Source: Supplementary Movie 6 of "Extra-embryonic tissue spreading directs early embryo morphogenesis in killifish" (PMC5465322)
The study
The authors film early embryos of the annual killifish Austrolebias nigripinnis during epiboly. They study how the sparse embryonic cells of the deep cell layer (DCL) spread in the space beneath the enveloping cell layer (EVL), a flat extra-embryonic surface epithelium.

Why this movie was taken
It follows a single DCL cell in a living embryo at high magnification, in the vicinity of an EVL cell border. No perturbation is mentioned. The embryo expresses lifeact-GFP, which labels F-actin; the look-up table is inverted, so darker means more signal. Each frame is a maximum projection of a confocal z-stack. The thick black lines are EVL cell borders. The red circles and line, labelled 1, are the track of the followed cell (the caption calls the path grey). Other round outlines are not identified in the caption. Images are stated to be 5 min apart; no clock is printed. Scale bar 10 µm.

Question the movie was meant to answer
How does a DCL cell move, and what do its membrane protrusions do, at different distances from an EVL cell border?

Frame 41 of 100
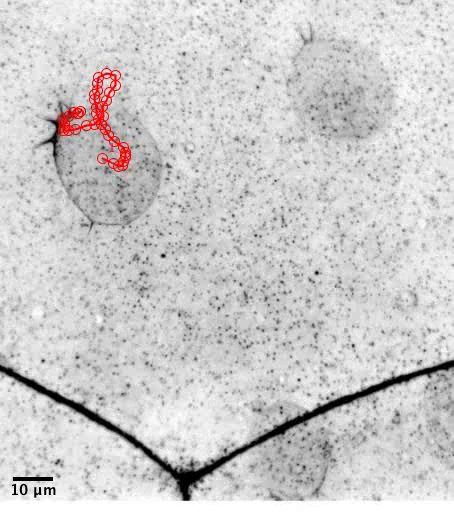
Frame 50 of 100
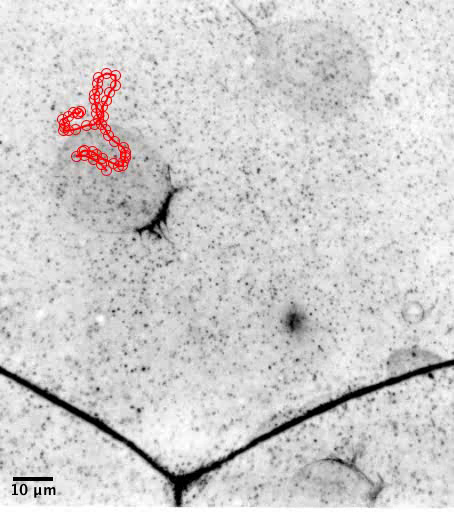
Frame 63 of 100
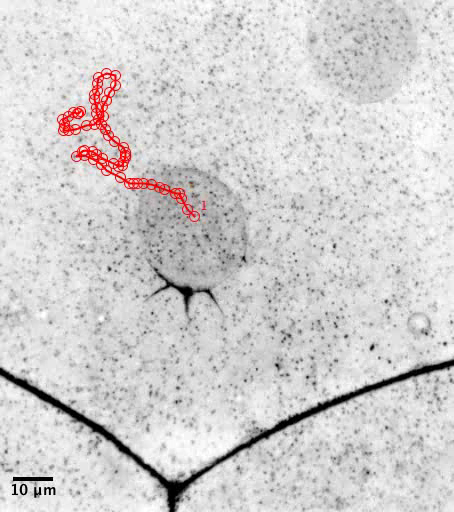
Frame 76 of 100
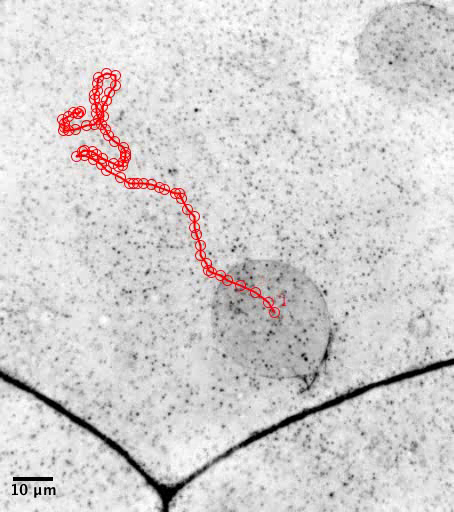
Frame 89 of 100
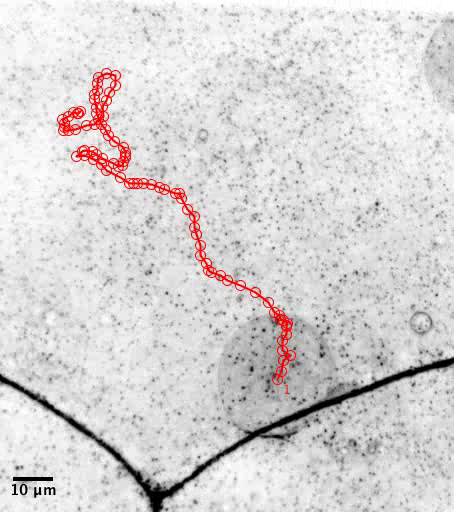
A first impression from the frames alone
A neighbour moves with a smooth leading edge while cell 1 uses dense spiked fronts. Seen: after about frame 54 the upper neighbour moves steadily away, roughly 10-15 µm while its leading side is still in view. That side stays smooth and poor in F-actin in the frames shown. Its last clear spikes sit elsewhere (frames 46-54), and only a thin arc appears on its upper edge near frame 66. Over the same period cell 1 builds stars and crescents. Inference: DCL cells may have a second mode (bleb-like, friction-driven, or with a lamella too thin to see), or this cell may be carried by flow or EVL movement. The notes credit displacement to spiked fronts, so this is a counterexample.

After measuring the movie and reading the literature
The "smooth" neighbour also builds bursts of actin
A killifish embryonic cell that seemed to glide with a smooth front does build short-lived actin-rich fronts on the side it moves towards, but most of them fell in frames missing from the still-image strip; whether those fronts pull the cell was not tested.

What could not be shown comes first. Whether actin fronts propel this cell is untested: its speed is the same with and without a visible front (0.231 vs 0.227 µm/min, p 0.76), and the match between front position and changes of direction is only suggestive (p 0.065). The conclusion is therefore limited to whether the leading edge is smooth, in one cell.

The movement is real. The neighbour travels 18.9 µm over frames 54-71, almost straight right, at 0.22 µm/min.

The smooth leading edge is not real. Viewed frame by frame, dark crescents and spikes appear on the upper-right rim at frames 55-56, 61-62, 64-67 and 73. The leading sector passes threshold in 6 of 18 frames and the trailing sector in 0 of 18; between thresholds 45 and 80 the leading count runs from 8 to 3 and the trailing count stays 0. Over frames 28-73 the counts are 18 and 0 of 46.

The cause of the mistaken impression is sampling. Of the seven strip frames in this window only frame 66 carries a front above threshold; five of the eleven skipped frames do. The top of the cell is also outside the image from about frame 53.

Carriage by the EVL is unlikely but only indirectly tested. The vertex moved about 2.5 µm, mainly left, a border stayed still and a vesicle shifted about 1.5 µm. No EVL border lies beside the neighbour and puncta failed as tracers.

Other evidence against a tidy account: most frames (12 of 18) show no strong leading front; the left flank is also active in 6 of 24 earlier frames; and in frames 74-84, when the front has left the image, the trailing sector passes in 2 of 11. A thin lamella, blebbing or missed bursts could fill the gaps; none was tested.

The paper already describes periodic polarised protrusions separated by blebbing in these cells, with a Rac1 requirement, and analyses only cell 1 of this movie (Figs 6, 7 and Supplementary Fig. 6). By eye, Movie 3 and a moving cell in Movie 5 show polarised fronts, while two Rac1-T17N cells do not and barely move. The nearest other paper is PMC5010735, on zebrafish mesendoderm.

Conclusion: the proposed counterexample is a sampling artefact. The neighbour does not contradict the authors' account; it does not by itself prove it.

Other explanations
1. A second mode (bleb-like or friction-driven) for the whole run, with no fronts: under 2%, contradicted by fronts at f55-56, 61-62, 64-67. Such a mode only in the gaps between bursts: about 7%; for it, unchanged speed in 12 of 18 (±45) or 10 of 18 (±60) front-free frames; not tested for blebs.

2. Carriage by the EVL or registration drift: about 4%. Against: over f54-71 the vertex moved about 2.5 µm, mainly left, the border at x=420 did not move and a ring vesicle shifted about 1.5 µm, against 18.9 µm right for the cell. No EVL border lies beside the neighbour. Puncta tracking failed as a test: correlation stays at zero shift and is lost by 5 frames. Flow beneath the EVL was not tested.

3. A lamella too thin for this projection between bursts: about 25% as an addition, not an alternative; not testable in a maximum projection.

4. Fronts hidden by the cut top edge or lost between 5-min frames: likely adds to the gaps; not measurable here.

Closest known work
PMC5465322 (source, opened in passages and figures): same cell type, periodic polarised F-actin protrusions separated by blebbing. Differs only in that this neighbour is not analysed.
PMC5010735 (Diz-Muñoz 2016, passages opened): nearest other paper. Zebrafish mesendoderm cells alternate runs with directed actin-rich protrusions and tumbles with enhanced blebbing. Same: intermittent actin-rich fronts in directed movement. Differs: species, tissue, faster imaging.
PMC2994655 (abstract only): mixed lamellipodia, filopodia and blebs.
PMC10067630 (passages opened): killifish aggregation model; no protrusion data in the passages read.
Left as new: nothing established; only the untested speed-without-front remark for one cell.

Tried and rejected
First circle fit missed the cell; redone and checked on images. A check returned no output. Puncta correlation rejected as a motion tracer. Cell 1 rim scores not used after about f63, and its front frequency is not compared. Rotation check of rim alignment (0.72 at 0, 0.80 at +45, -0.72 at 180) is geometric, not a significance test. The proper circular-shift test gives p 0.065, so no claim is made that fronts track turns.

